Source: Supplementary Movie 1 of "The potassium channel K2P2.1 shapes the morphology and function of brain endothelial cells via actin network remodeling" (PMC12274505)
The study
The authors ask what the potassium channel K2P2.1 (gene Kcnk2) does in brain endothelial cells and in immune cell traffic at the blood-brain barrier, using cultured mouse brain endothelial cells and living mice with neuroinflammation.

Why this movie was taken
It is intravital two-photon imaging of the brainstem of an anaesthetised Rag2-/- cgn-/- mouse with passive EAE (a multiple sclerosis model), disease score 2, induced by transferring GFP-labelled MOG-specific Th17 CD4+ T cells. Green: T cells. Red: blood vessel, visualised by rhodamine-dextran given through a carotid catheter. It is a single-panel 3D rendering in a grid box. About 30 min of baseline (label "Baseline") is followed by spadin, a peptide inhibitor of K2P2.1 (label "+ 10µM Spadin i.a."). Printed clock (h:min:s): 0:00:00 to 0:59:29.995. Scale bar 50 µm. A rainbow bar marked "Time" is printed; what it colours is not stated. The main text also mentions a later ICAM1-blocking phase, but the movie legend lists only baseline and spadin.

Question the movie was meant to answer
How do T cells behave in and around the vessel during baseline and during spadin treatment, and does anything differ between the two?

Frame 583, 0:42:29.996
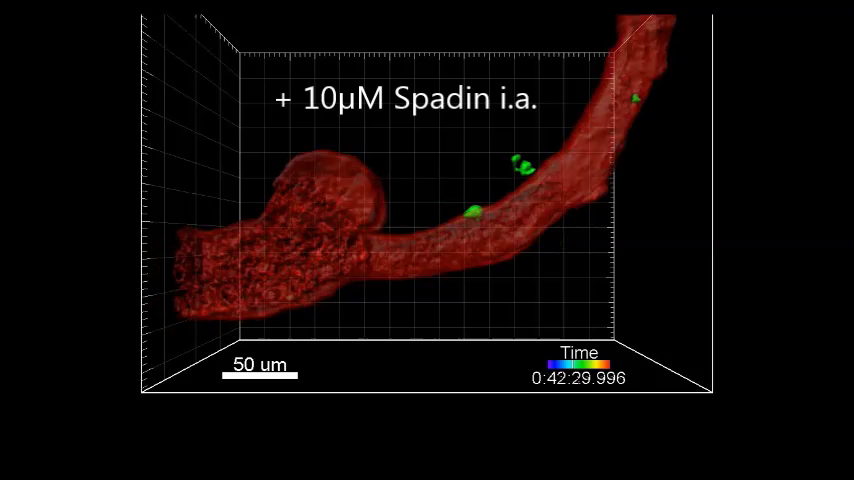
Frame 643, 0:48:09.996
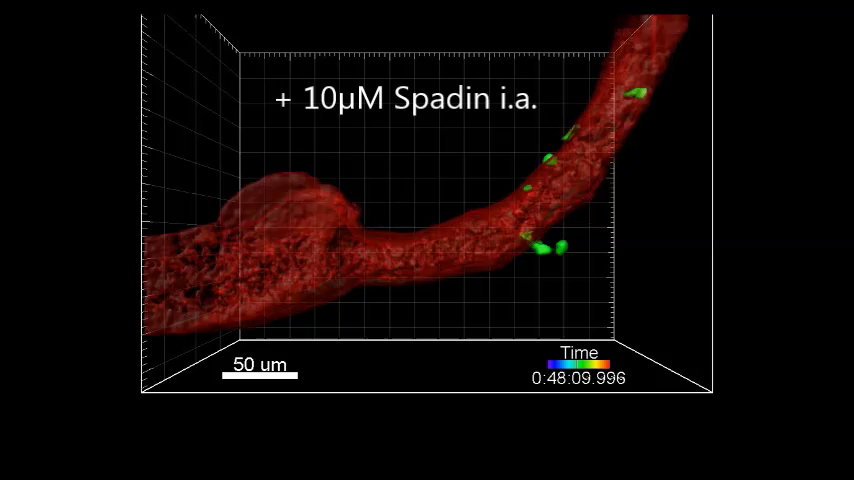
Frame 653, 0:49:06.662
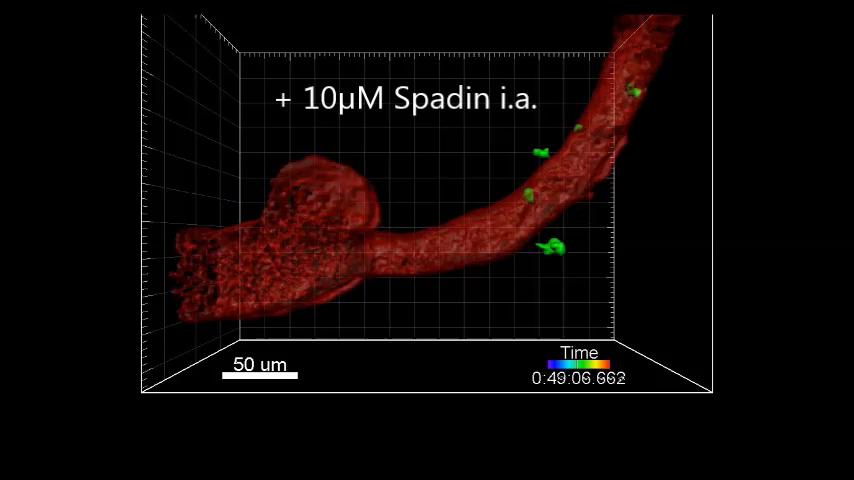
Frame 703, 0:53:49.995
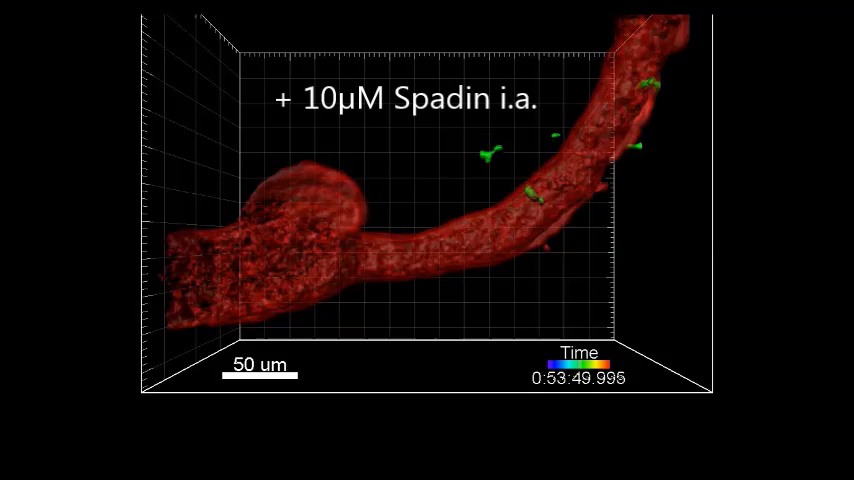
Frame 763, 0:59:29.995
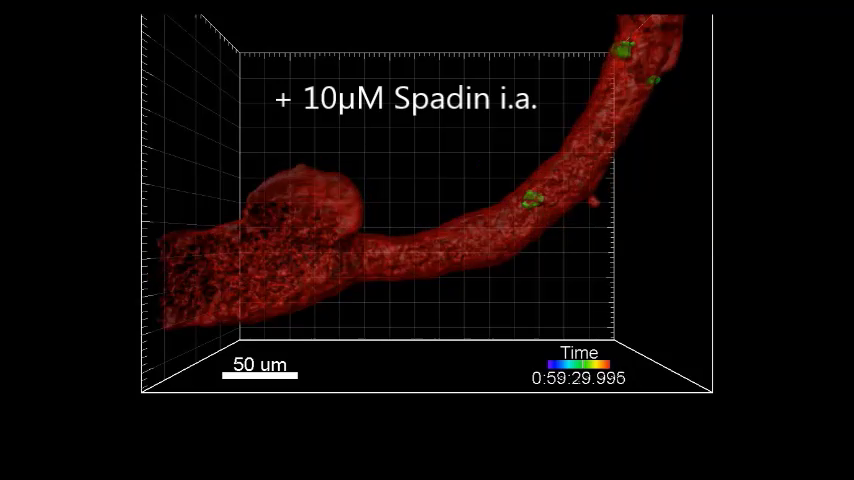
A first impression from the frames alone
One T cell goes from over the lumen to clearly outside the vessel during spadin. Seen: a GFP T cell lies over the lumen at 47:13, straddles the inner edge at 48:09, sits just outside at 49:06, and is about 30 µm clear by 53:49, at roughly 7 µm/min with no pause at the edge. It is the only cell followed continuously from vessel projection to tissue. Inference: it could be a fast diapedesis, or a perivascular cell rounding the outer face before entering parenchyma. Early baseline shows no such departure. The endothelium is unlabelled, so passage itself is unresolved.

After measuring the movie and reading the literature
T cell slides off a brainstem vessel
One immune cell moves in about six minutes from over a brainstem blood vessel to about 30 µm outside it, but the flattened view cannot show whether it came out of the blood or had been crawling along the outside of the vessel wall.

What cannot be tested comes first: without raw z-slices or an endothelial label, this movie cannot show whether the cell crossed the vessel wall, and with one mouse and no vehicle it cannot show that spadin caused the event.

The movement itself is real, for one cell (C). During spadin it lies 11 µm inside the projected vessel edge at 47:13, straddles the edge at 48:09, is 7 µm outside at 49:06 and 30 µm outside at 52:53. It moves at about 7 µm/min relative to the edge and does not pause there. From frame 627 every step has only one plausible partner, and edge wobble is 1-3 µm. No cell is fully outside in 32 baseline time points, against 19 of 31 under spadin.

The statement that C is the only cell so followed is wrong. Cell D, with unambiguous links, starts outside the inner edge, crosses the vessel image and appears briefly outside the opposite edge. Cell E probably does the same, with one ambiguous link at exit. C's own origin is unknown: it first appears merged with a resident cell, and a body lying outside one time point earlier could be C.

Which compartment was C in? The rendering gives a weak depth cue. C's colour fits a position between the front and back vessel surfaces at 3 of 3 time points, favouring a start inside the vessel. Against that, E was outside and untinted at three time points, then fits 'between' at 4 of 4, so the cue does not prove lumen. D fits 'behind' at one of two time points, which makes it a weaker comparison for C than I first thought. The authors' endothelial labelling lies tight against the blood volume, which also argues against much perivascular space within the rendered surface. I therefore hold extravasation and wall-crawling followed by departure at equal odds, 0.45 each.

The event class is already in the paper. Fig. 1c shows a cell emerging within minutes, Fig. 1e counts crossings, and the peer review file lists 11 events in 5 baseline mice and 96 in 7 spadin mice. The authors classified cells by 3D rotation, which uses depth that the movie lacks. A reviewer raised the dextran objection. Crossing in minutes, abluminal scanning and the difficulty of separating perivascular from extravasated cells are in other papers. What remains is an ordinary event, and a caution that a path across a projected vessel edge does not by itself show an exit from blood.

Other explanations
1. Perivascular crawling along the wall, then departure; 0.45. For: 2 neighbouring cells (D, E) enter the vessel image from outside at about 4-17 µm/min; the lumen reading of those would need re-entry into blood. Against: C fits 'between surfaces' in 3 of 3; D is a weaker control than first thought: of 2 time points over the vessel, 1 fits 'behind' (misfit 18 against 49, frame 677) and 1 fits 'between' poorly (misfit 30, frame 667), so D may have passed behind the vessel whereas C shows no such sign.
2. Identity switch: 0.05 after frame 627; a live possibility before it, where C is merged.
3. Rendering artefact: 0.05 for the main displacement, 41 µm against 1-3 µm jitter. Fragmentation does affect counts and early linkage.
4. Spadin as the cause: untestable here; one recording, no vehicle, drug and time confounded. 0/32 against 19/31 time points agrees with the paper's group result but is not evidence about C.

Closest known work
Nearest: PMC12274505 (source, opened): same event class in Fig. 1c-e; this individual cell and D/E are not described. 
PMC5387098 (opened, passages): EAE spinal cord two-photon; diapedesis judged by T-cell protrusion outside the dyed lumen, 10-30 min after arrest; crawling 8-15 µm/min. Same criterion, other site. 
PMC6813462 (opened, passages): Th17 in inflamed spinal leptomeninges, mean 3.7 µm/min, about 30% following vessel walls after extravasation; authors could not tell cells between endothelium and basement membrane from fully extravasated ones. Same behaviour as D/E, slower on average. 
PMC5116921 (opened, passages, review): T cells scan the abluminal surface after extravasation. 
PMC9715433 (opened, passages): lymph node HEV; trans-endothelial time 1.5±0.9 min, perivascular crawling 5.3±1.7 and parenchyma 8.9±2.3 µm/min. Other organ. 
PMC7694901 (opened; the one passage found concerns the perivascular-to-parenchyma step only). 
Left as new: nothing beyond a caution about reading this one projection.

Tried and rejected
First line-transmission measure used a wrong column and gave zeros, corrected in a check. My first lean to perivascular crawling (0.55) was lowered after the depth-tint test put C between the surfaces 3 of 3 times and D behind in 1 of 2. Tint as proof of lumen was rejected because E, from outside, gives it too; 101 of 108 blobs over the vessel fit 'between' (54 of 56 baseline, 47 of 52 spadin), so it separates few cells. Tracing C before frame 617 failed.

